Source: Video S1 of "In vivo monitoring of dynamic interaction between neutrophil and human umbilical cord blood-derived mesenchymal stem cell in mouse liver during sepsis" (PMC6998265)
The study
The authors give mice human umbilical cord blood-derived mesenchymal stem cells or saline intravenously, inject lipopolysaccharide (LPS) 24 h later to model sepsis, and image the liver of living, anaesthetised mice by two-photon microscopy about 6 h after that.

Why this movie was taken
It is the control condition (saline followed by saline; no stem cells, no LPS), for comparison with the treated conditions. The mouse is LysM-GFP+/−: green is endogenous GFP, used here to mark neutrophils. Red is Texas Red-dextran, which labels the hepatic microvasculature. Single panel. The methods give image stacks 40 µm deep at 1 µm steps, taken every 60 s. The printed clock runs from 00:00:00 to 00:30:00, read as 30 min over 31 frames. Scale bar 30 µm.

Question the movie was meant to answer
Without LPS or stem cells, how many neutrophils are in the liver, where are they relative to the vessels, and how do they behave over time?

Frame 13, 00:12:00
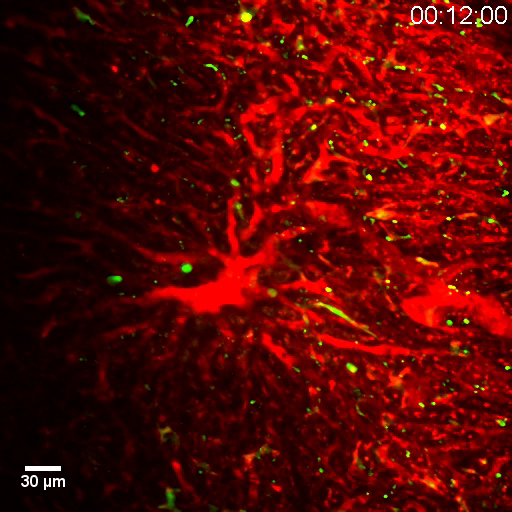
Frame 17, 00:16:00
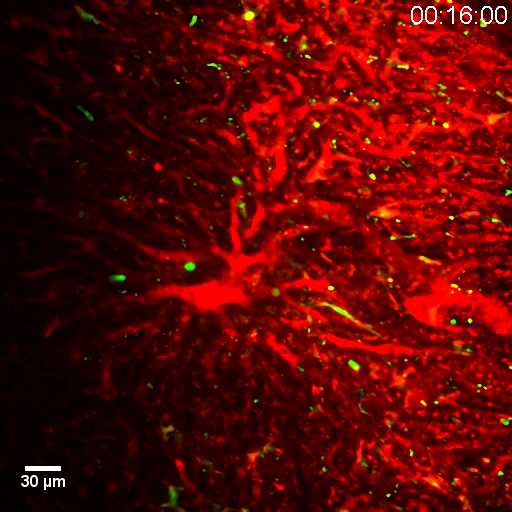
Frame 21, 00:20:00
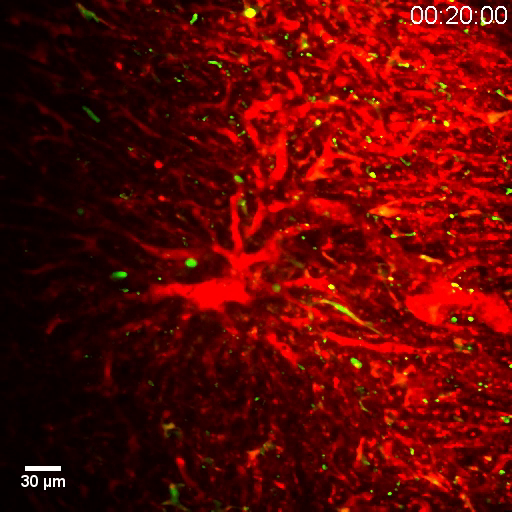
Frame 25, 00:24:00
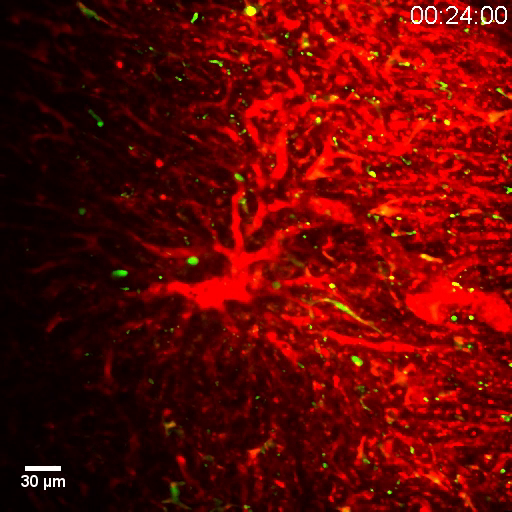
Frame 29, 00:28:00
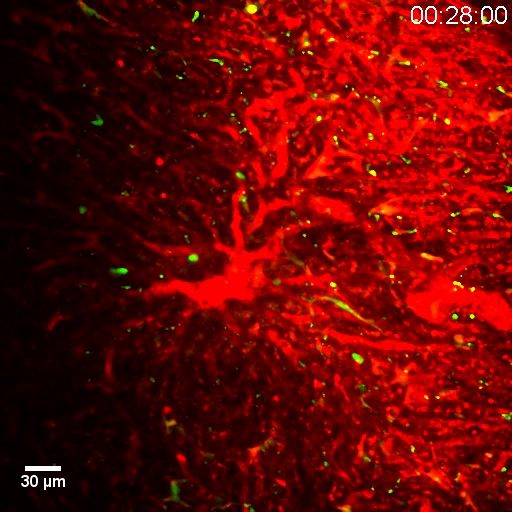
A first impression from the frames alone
A resting GFP-positive cell starts crawling, stops, folds and lengthens along a new axis without any LPS. Seen in frames: an oval cell rests for about 10 min, pushes out a lobe, stretches into a rod and moves roughly toward the hub at 1-2 µm/min. It then becomes head-and-tail shaped, stops, folds into a hook and ends lying across its former path by frame 31, while its neighbours stay put. Established: leukocytes crawl by front actin protrusion and rear actomyosin contraction, and can repolarise. Inference: this is a full rest-crawl-pause-repolarise cycle in an unstimulated liver. The background asks about baseline behaviour but does not describe such switching. The cell could be a neutrophil or a patrolling monocyte, since LysM-GFP marks both.

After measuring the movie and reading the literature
One resting liver immune cell starts crawling
In the liver of a mouse given neither bacterial toxin nor stem cells, one fluorescent white blood cell sat still for about ten minutes, crept roughly two cell-lengths, stopped and drew in its tail, while the five cells the authors marked as neutrophils stayed in place.

The movement is real, but it is one cell in one movie. In a liver given neither LPS nor stem cells, a GFP-positive cell about 9 µm long stays put for ten minutes. At frames 11-12 it pushes out a bright lobe, draws into a rod 18-21 µm long, and creeps toward the hub, front and rear both at about 1.5 µm/min and each covering more than 20 µm. The front stops at frame 25, the tail keeps coming in, and by frame 31 the cell lies nearly horizontal, across its former path. Registering the tissue with windows that leave the cell out gives a net shift of 22.5-24.3 µm in both colours.

Four things could not be tested: depth, cell identity, the vessel wall and the cause of starting. Depth matters. Summed green rises about 2.5-fold while the nearest static object varies by at most 1.4-fold, so the cell probably moved in depth and the 'resting oval' may be only part of it. The rear also leaves its starting place, so this cannot be the whole story. The dextran shows no vessel on the path beforehand; a sinusoid is a guess from shape. The cell is smaller and dimmer than three of the arrowed neutrophils, though another arrowed cell is about as dim.

Rest, crawl and stop are therefore seen. Repolarisation is not: the movie ends before the cell goes anywhere on its new axis. Nor is this what unstimulated cells generally do here, since the five cells the authors arrowed as neutrophils stayed within about 5 µm. A single rule for 'rest, then go' finds 1 of 56 tracks here, 4 of 20 in the stem-cell-only movie, 0 of 8 with stem cells and LPS, and 11 of 58 with LPS alone. Two of the four in the stem-cell-only movie were confirmed by eye. These fractions depend on tracker settings: a larger size limit loses this cell altogether.

The paper counts control neutrophils without describing how they move. Its Fig. 3a shows this cell, in head-and-tail form, without an arrow. Figs 1 and S2 do not show control behaviour. The nearest known result is PMC10945343, where mobile myeloid cells in vessels of control mouse liver average 2.76 µm/min and are arrested most of the time. What is left as new is one cell followed through start, stop and change of axis. It is ordinary leukocyte stop-and-go behaviour, of modest interest.

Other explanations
1) A still cell whose parts enter and leave the imaged depth: about 5% as the full explanation, likely as a contributor. For: summed green rises from ~3.2k to ~8.5k by frame 27 and area nearly doubles by frame 23, while the nearest static object varies at most 1.4-fold; the 'rest' may show only part of the cell. Against: the rear also travels >20 µm and the start is empty at the end. The deciding z-stack test cannot be run.
2) Two cells, one arriving as the bright lobe as the other leaves: about 5%. For: dumbbell at frames 12-17. Against: single even rod at frames 19-23 and a continuous kymograph.
3) Drift or the frame 14/15 jump: <2%. Motion starts at frame 11 and survives four registrations that exclude the cell.
4) Passive transport by flow: about 3%. Too slow (1.5 µm/min), with tail retraction.
5) Monocyte or resident macrophage rather than neutrophil: not excluded; affects the name of the cell, not the movement.

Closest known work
Nearest: PMC10945343 (passages read). Mobile amoeboid CX3CR1-GFP cells in vessels of oil-treated control mouse liver average 2.76 µm/min with arrest coefficient 0.78. Same: slow, mostly arrested amoeboid cells in uninjured liver. Differs: another reporter, population averages. Left as new: one LysM-GFP cell followed through start, stop and change of axis.
PMC5770890 (passages read): LysM-eGFP liver, 30 min at 1 frame/min with a sham group; injury gave faster, longer neutrophils. Same reporter, organ and sampling; averages only in the passages read.
PMC6913334 (passages read): same laboratory, LysM-GFP liver with Texas Red-dextran, water-treated controls; reports neutrophil numbers and concludes that the imaged cells adhere inside vessels; no single-cell start or stop found.
PMC5742122 (review, passages read): monocyte patrolling at about 9-36 µm/min in other beds, with hairpin turns; states that neutrophil crawling is evident only on activated endothelium.
PMC7527534 (review, passages read): GFP-high cells are almost exclusively neutrophils, GFP-low are monocytes and macrophages.
PMC5958313 (passages read): LysM-GFP cells in infected liver. PMC6513871 (passages read): eosinophils patrol several healthy tissues, sporadic in liver.

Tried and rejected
Against the reading: (a) 5 of 6 leukocyte-like cells here never moved >10 µm; (b) raising the tracker's size limit from 18 to 35 µm2 loses this cell and leaves 0 movers of 26 tracks, so the automatic count depends on settings; (c) no vessel visible on the path beforehand; red appearing with the cell may be bleed-through or video compression; (d) green sum changes 2.5-fold; (e) rest-then-go is 0 of 8 in S3; (f) by the same rule, no go-then-rest was scored here, since the final stop is too short and the tail is still moving.
Also checked: no repeated frames; mean red rises from 55 to 105 while green is steady. My first neighbour windows for arrowed cells were misplaced and gave no values; repeated in a check.
Nine searches gave no matching single-cell report; older work outside open access was not reachable.

